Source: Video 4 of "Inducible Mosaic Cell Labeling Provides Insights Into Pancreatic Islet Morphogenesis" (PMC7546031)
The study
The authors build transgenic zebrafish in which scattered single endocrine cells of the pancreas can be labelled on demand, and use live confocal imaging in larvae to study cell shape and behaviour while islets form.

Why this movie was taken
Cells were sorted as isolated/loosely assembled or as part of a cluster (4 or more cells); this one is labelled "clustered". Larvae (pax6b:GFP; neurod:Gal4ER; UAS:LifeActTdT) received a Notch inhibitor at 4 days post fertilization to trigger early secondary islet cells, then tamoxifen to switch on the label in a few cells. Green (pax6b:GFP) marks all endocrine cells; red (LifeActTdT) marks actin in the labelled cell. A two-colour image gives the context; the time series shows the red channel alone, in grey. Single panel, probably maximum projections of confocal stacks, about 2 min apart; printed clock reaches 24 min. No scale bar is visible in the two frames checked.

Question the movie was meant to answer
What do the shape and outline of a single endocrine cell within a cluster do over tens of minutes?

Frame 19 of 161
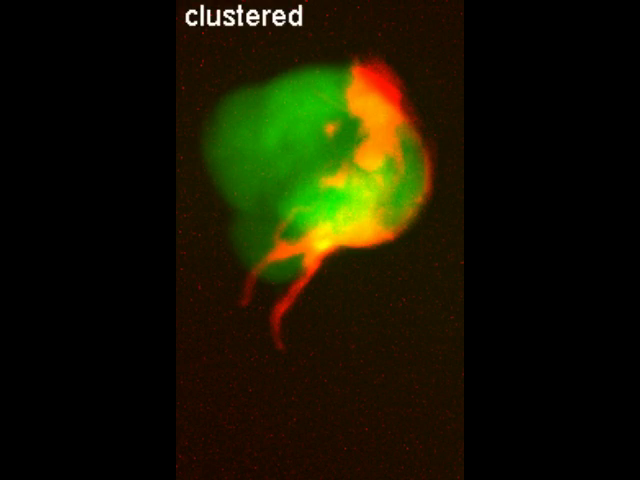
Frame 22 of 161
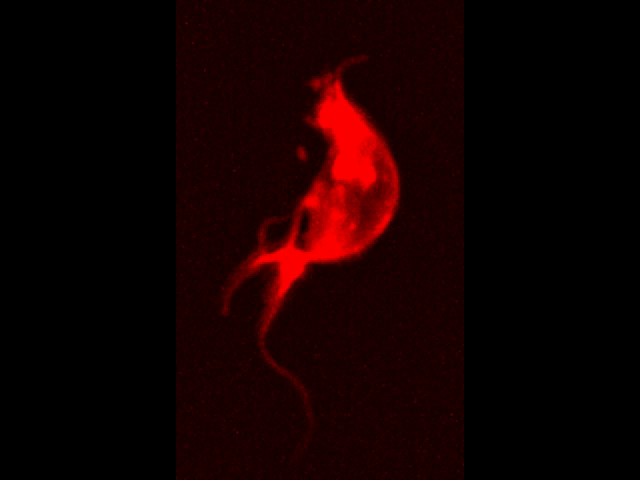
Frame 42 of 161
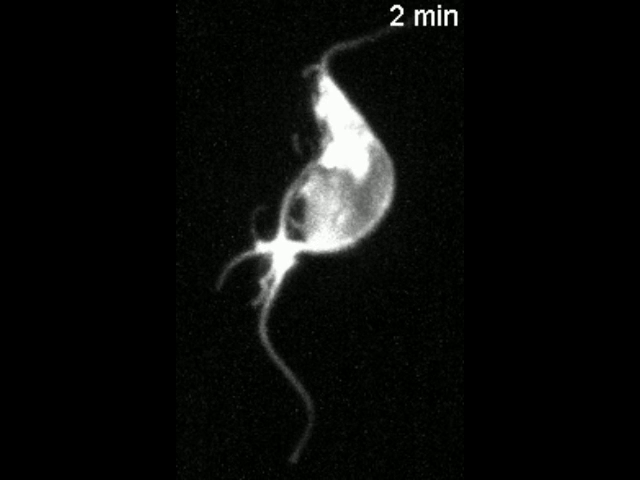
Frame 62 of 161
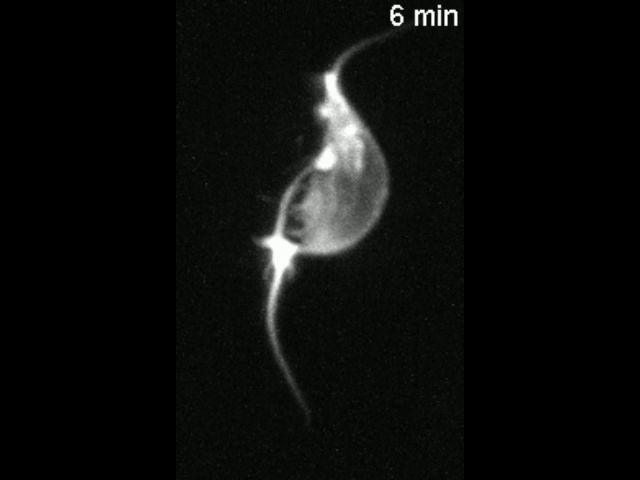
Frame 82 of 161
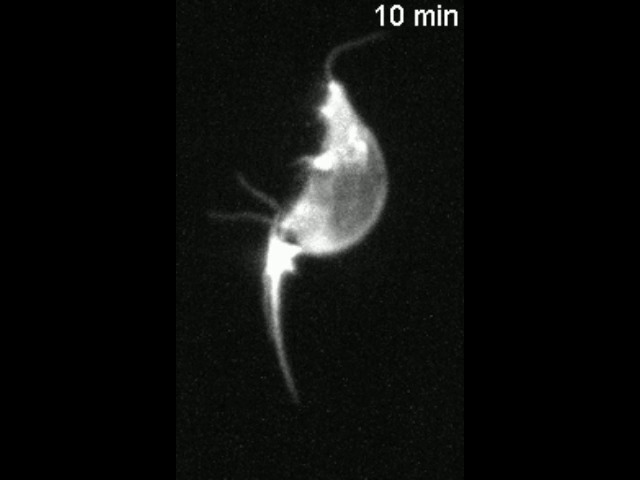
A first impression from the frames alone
A comb of fine strands spans the gap before it fills, resembling filopodial zippering. Seen: one or two filaments cross the gap at 2 min. A row of short teeth lines the body edge facing the strand at 4-6 min. Labelled material fills most of the gap at 8 min, and by 10 min only a small hole remains. Inference: the teeth may draw the body edge and the strand together, as filopodia do when epithelial edges fuse (established knowledge). This would be a local sealing behaviour, either within one crescent cell or between two labelled cells, rather than free exploration. Retraction fibres are less likely because the gap closed after the teeth appeared.

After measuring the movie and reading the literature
Few strands cross a slit, then it fills
In one young zebrafish islet cell, one or two fine actin strands crossed a slit about one micrometre wide beside a bright actin rib, and within a few minutes the lower slit looked filled in projection while the upper rib faded and a small dark hole stayed.

What could not be tested comes first: the movie has no depth, no membrane label, no perturbation and only one image every 2 min. Cause is therefore open. Everything below concerns one event in one cell, absent by eye from the three other movies opened.

The cell in Video 4 is a crescent with a bright actin rib along part of its hollow side, meeting the body at an actin-rich hub. Between rib and body is a slit of about 1-1.5 um (scale inferred from Fig. S8D). Each image is repeated about ten times, so six real time points carry the claim.

Fine strands do cross the slit. Requiring a ridge to continue across the slit gives one at 2 min, one weak one at 4 min and one strong one at 6 min, against none in 24 windows inside the body and 27 outside it. More teeth appear if single columns are accepted, but body texture gives peaks as high. "One or two strands" is fair; "a comb" is not shown.

The lower slit then looks filled by 8 min. At one height the body edge advances stepwise (307, 298, 285 px at 4, 6, 8 min); a little lower it jumps from 304 to 281 px in one interval. Higher up the slit is still open at 8 min and the rib itself fades. A small hole by the hub remains to 24 min, faint and shrinking.

Zippering predicts edges drawn together. Instead the slit widened as the first bridge appeared, and between 4 and 8 min the rib moved 4-5 px away from the body, not toward it. The best account is ordinary remodelling: a few filopodia, then spreading of the body over the lower slit and loss of the upper rib, about even odds. The main rival is that material at another depth slid beneath the rib in the maximum projection; the one-interval jump and the thick cell in Fig. 7C fit that too. The first bridge could also be a retraction fibre left as the rib moved off.

The authors print the series in Fig. S8D without marking these strands, and count filopodia from 1.0 um. Figs 7, 8, 9, S7 and S9 show no such event. Their 2018 paper already reports narrow filopodia turning into broad connections between islet cells and discusses pulling by filopodia; sheets overrunning filopodia are known in fibroblasts. Only the within-outline setting is left as new, on a count of one.

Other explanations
1. Depth or tilt: body material at another level comes to lie beneath the strand in projection. For: maximum projections, thick cell with parts at different levels, single-interval jump at y 224. Against: far rim nearly fixed in x; graded advance at y 216. About 0.3.
2. Retraction fibres left as strand and body separate. For: the first bridge appears as the strand moves 5 px away (0-2 min). Against: the strongest ridge is at 6 min, and the body edge hardly withdrew (2 px). About 0.1.
3. Zippering by teeth that pull the edges together. For: bridges precede filling. Against: slit widened over 0-2 min as the first bridge appeared; strand moved away from the body; only about one coherent tooth per time point; upper slit lost its border and was not sealed; hole remained. A body pulled onto a fixed strand is not excluded. About 0.07.
4. Noise or compression: not for the 2 and 6 min ridges (0 of 24 and 0 of 27 null windows; also visible in the separately rendered Fig. S8D); possible for the weaker teeth. About 0.03 as the whole account.
5. Two labelled cells: untested; authors treat it as one.

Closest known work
Nearest opened: PMC5818004 (Freudenblum 2018, passages opened): same lab and cell type; narrow filopodia become broader connections as cytoplasm shifts, and the discussion cites proposals that filopodial contacts pull cells together, including dorsal closure. Left as new: only that the bridge and filling lie within one cell outline at about 1 um and minutes.
PMC4167701 (passages opened): lamellipodia advance over filopodia in cultured fibroblasts; same order of events, differs in setting and marker.
PMC7546031 (source, opened): same pixels, event not described.
PMC4846376 and PMC5339884 (abstracts only): protrusions in neural fold fusion and dorsal closure, between opposing epithelia.
PMC2440488 could not be opened.

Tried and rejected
A full comb: rejected, one coherent ridge per time point at 2, 4 and 6 min. Single-column ridge height as proof: rejected, body texture reaches 0.49. A check median gap widths after 4 min: withdrawn, replaced by a check. Saturation and in-plane drift as cause of the early strands: not supported. Searches for self-contact and transcellular hole closure found no match.

